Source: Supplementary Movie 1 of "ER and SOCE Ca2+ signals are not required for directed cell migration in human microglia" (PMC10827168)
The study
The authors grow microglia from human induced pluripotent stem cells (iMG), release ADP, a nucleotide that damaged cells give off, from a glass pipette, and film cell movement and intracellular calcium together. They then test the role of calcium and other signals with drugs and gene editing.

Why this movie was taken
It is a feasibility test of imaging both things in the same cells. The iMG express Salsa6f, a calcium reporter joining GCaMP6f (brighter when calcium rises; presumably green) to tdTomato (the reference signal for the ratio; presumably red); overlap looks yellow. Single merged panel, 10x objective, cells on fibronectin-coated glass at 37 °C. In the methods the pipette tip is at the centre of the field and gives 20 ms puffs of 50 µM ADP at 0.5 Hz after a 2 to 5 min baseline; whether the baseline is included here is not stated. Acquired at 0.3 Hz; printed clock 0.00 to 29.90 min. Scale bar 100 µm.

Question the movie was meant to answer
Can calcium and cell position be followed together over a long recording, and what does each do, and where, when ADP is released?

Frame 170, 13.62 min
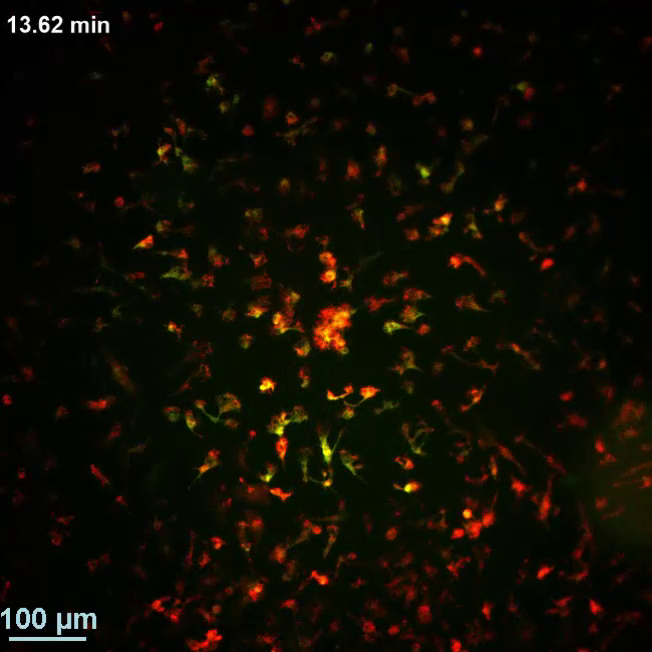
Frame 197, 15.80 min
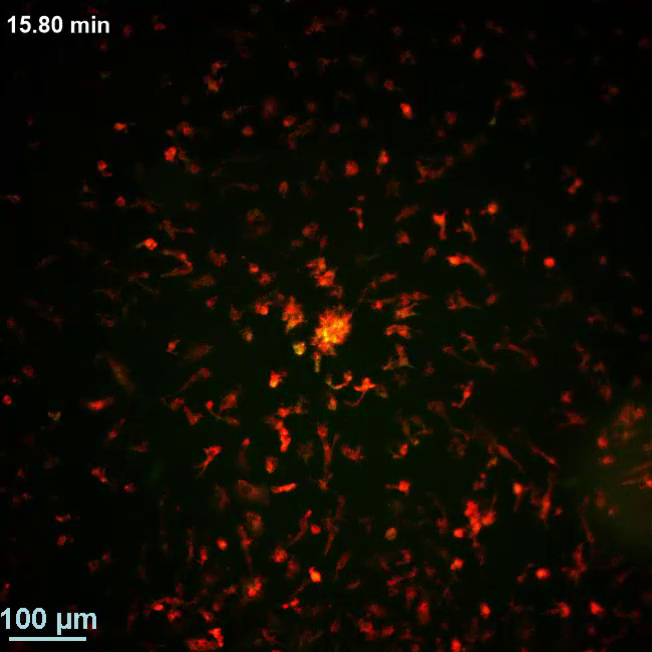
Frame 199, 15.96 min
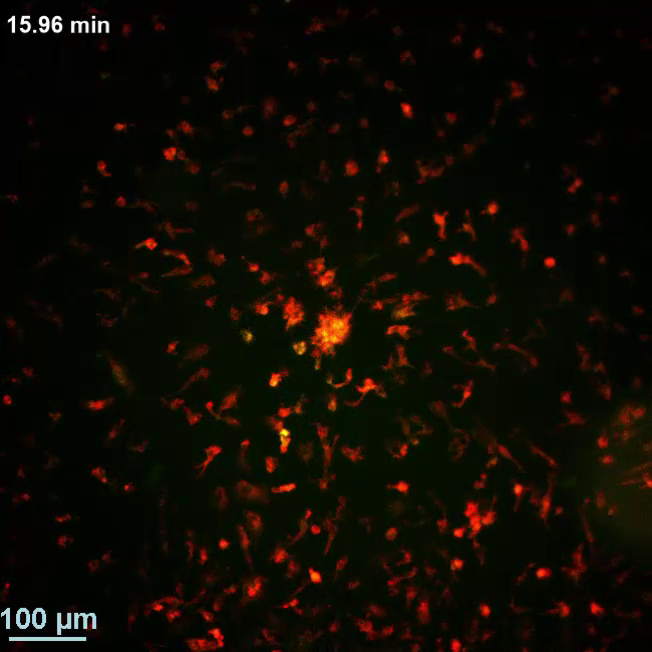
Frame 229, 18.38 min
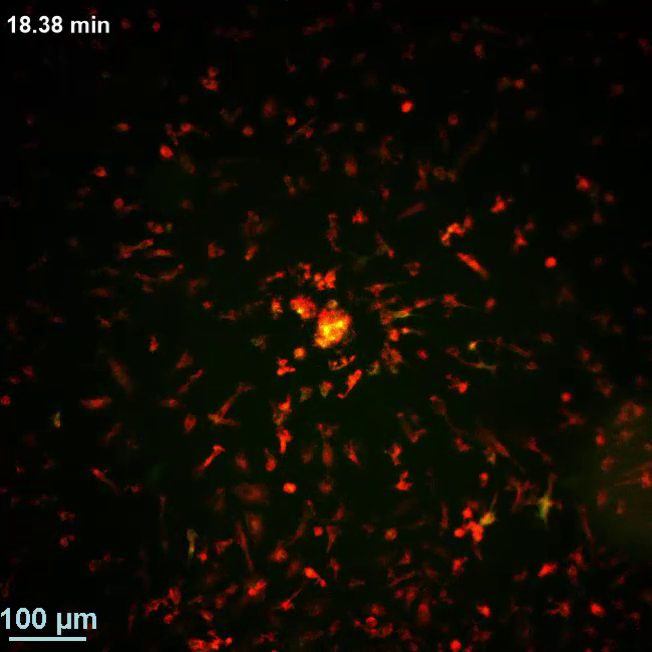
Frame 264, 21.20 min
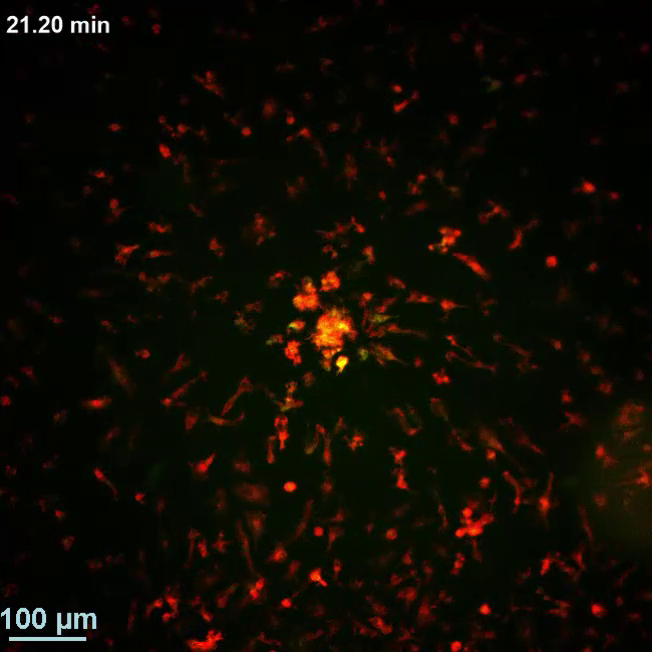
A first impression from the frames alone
Shared calcium response and long-range recruitment stop together, while short-range recruitment continues. Seen in frames: GCaMP6f falls from about 14.91 min near the cluster and about 15 s later at 300 µm or more. By frame 191 (15.31 min) most outer cells are tdTomato-dominated. According to the notes, cells 120-230 µm out go from nearly 3 µm/min inward to no net approach from about 15.07 min, while nearer cells keep joining to the end. Both sides fall together although they had responded on very different schedules, so a common external cause fits better than desensitisation of each cell. Inference: ADP delivery stopped or dropped, and a leak or cluster-derived cue kept a short gradient. Motility stopping within tens of seconds would mean that migration here needs continuous input, with little directional memory. The same coincidence could instead mean that loss of calcium halted movement.

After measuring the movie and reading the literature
Microglia lose their course when ADP signal collapses
In one film of human microglia drawn to a pipette releasing ADP, calcium fell across the field within seconds about 13 minutes after the response began, and about half a minute later cells farther out stopped approaching, while cells near the tip kept coming in as they had before the response.

Human microglia in this film answer ADP from a pipette with a calcium rise and inward travel. The first reader saw both fade near 15 min in distant cells while near cells kept coming. The pixels confirm this. Its cause cannot be proved: there is no puff log and I found no optical trace of the puffs.

Calcium falls in every ring outside the central cluster around 14.9-15.1 min. Of 44 tracked cells beyond 80 µm with a clear fall, 35 reach half-fall between 14.75 and 15.15 min; most cells beyond 300 µm show no clear fall. Red intensity and sharpness do not step and flash frames lie elsewhere.

About 25 s later cells 120-230 µm out lose their course (break at 15.40 min, interval 15.15-15.56). Inward tracks drop from 33 of 43 to 8 of 40. They do not stop; their speed is unchanged. The mean turns outward, but this is uneven: all 12 left-sector tracks go outward, while elsewhere 14 of 28 do and the mean is not different from zero. Fronts collapse and cells round up, so recoil or a local flow may explain part of it. Field-wide retreat is therefore not claimed.

Within 120 µm, 15 of 20 tracks still move inward just after the fall, as did 17 of 22 in the first two minutes, before the response began. A transient dip at 80-120 µm is present. The simplest account is pulsed delivery that ended or collapsed near 14.9 min on top of a tip leak present from the start; both are inferred. A cluster-made cue is not needed, since no cluster existed at the start.

Loss of calcium in the cell is not required: of 10 approaching cells with flat, low calcium, 9 lost their approach, against 14 of 23 whose calcium fell. The sample is small and calcium was read at one spot per cell. It fits the paper's finding that efficiency survives thapsigargin, CPA and ORAI1 loss. Movie 2 approaches steadily for an hour, so recruitment need not run down by itself.

The paper's analysis windows end before this event; all seven main figures and the supplement's text show no withdrawal. Loss of direction in falling attractant is known in Dictyostelium and discussed in neutrophils. What remains new is its timing beside calcium in human microglia, from one unplanned event.

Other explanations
Calcium loss itself ends approach, about 8%: for, calcium falls about 25 s earlier and 14 of 23 falling inward cells lose course; against, 9 of 10 flat inward cells do too, and the paper finds efficiency unchanged after thapsigargin, CPA and ORAI1 loss.
Receptor desensitisation, about 5%: against, near-synchronous fall over distance and an hour of steady approach in Movie 2.
Focus, illumination or splice artefact, about 2%: against, red signal and sharpness do not step, flashes at other times.
Other unlogged change (medium, temperature, flow), about 5%: not excluded; a local flow could also account for the left-sector outward motion.
Sub-rival, cluster-made attractant for near cells, about 15%: against, near cells already approached at 0-2 min; it could still add later.
Sub-question, retreat versus recoil of collapsing fronts in the left sector: fronts visibly shrink and cells round up; front/rear traces of 12 cells at 170-230 µm are too noisy to decide.

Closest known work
Nearest opened: PMC4272253 (opened by keyword), Dictyostelium: direction sensing is suppressed when attractant falls with time, even in a remaining gradient, and slow waves give reversed movement. Same: course is lost when the signal falls. Differs: amoeba, controlled waves, Ras readout.
PMC5507070 (opened by keyword), human neutrophils: flattening, falling gradients limit recruitment, and it cites rapid loss of gradient as causing loss of polarity. Same: falling signal ends recruitment. Differs: slow depletion over tens of minutes, no calcium.
Albrecht & Petty 1998, PMC20209 (not opened; title in a reference list): neutrophil orientation reverses in falling attractant.
PMC8906810 (opened by keyword), human iPSC microglia: ADP and calcium tune motility, chemotaxis to ADP; withdrawal not in the passages returned.
PMC10827168 and PMC12424127 (opened): same assay, no withdrawal analysis found.
Left as new: timing in human microglia, with calcium and position in the same cells, from a single unplanned event.

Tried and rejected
Field-wide retreat, claimed in my first draft: rejected; without the left sector the mean is not different from zero. Full stop of motility, the first reader's wording: rejected at 120-230 µm, where speed is unchanged. Optical puff record: none readable. Front/rear segmentation: too noisy. First ring script returned no output, rewritten. Drift as cause: under 1.3 px. Searches for microglia after attractant withdrawal: no direct match.

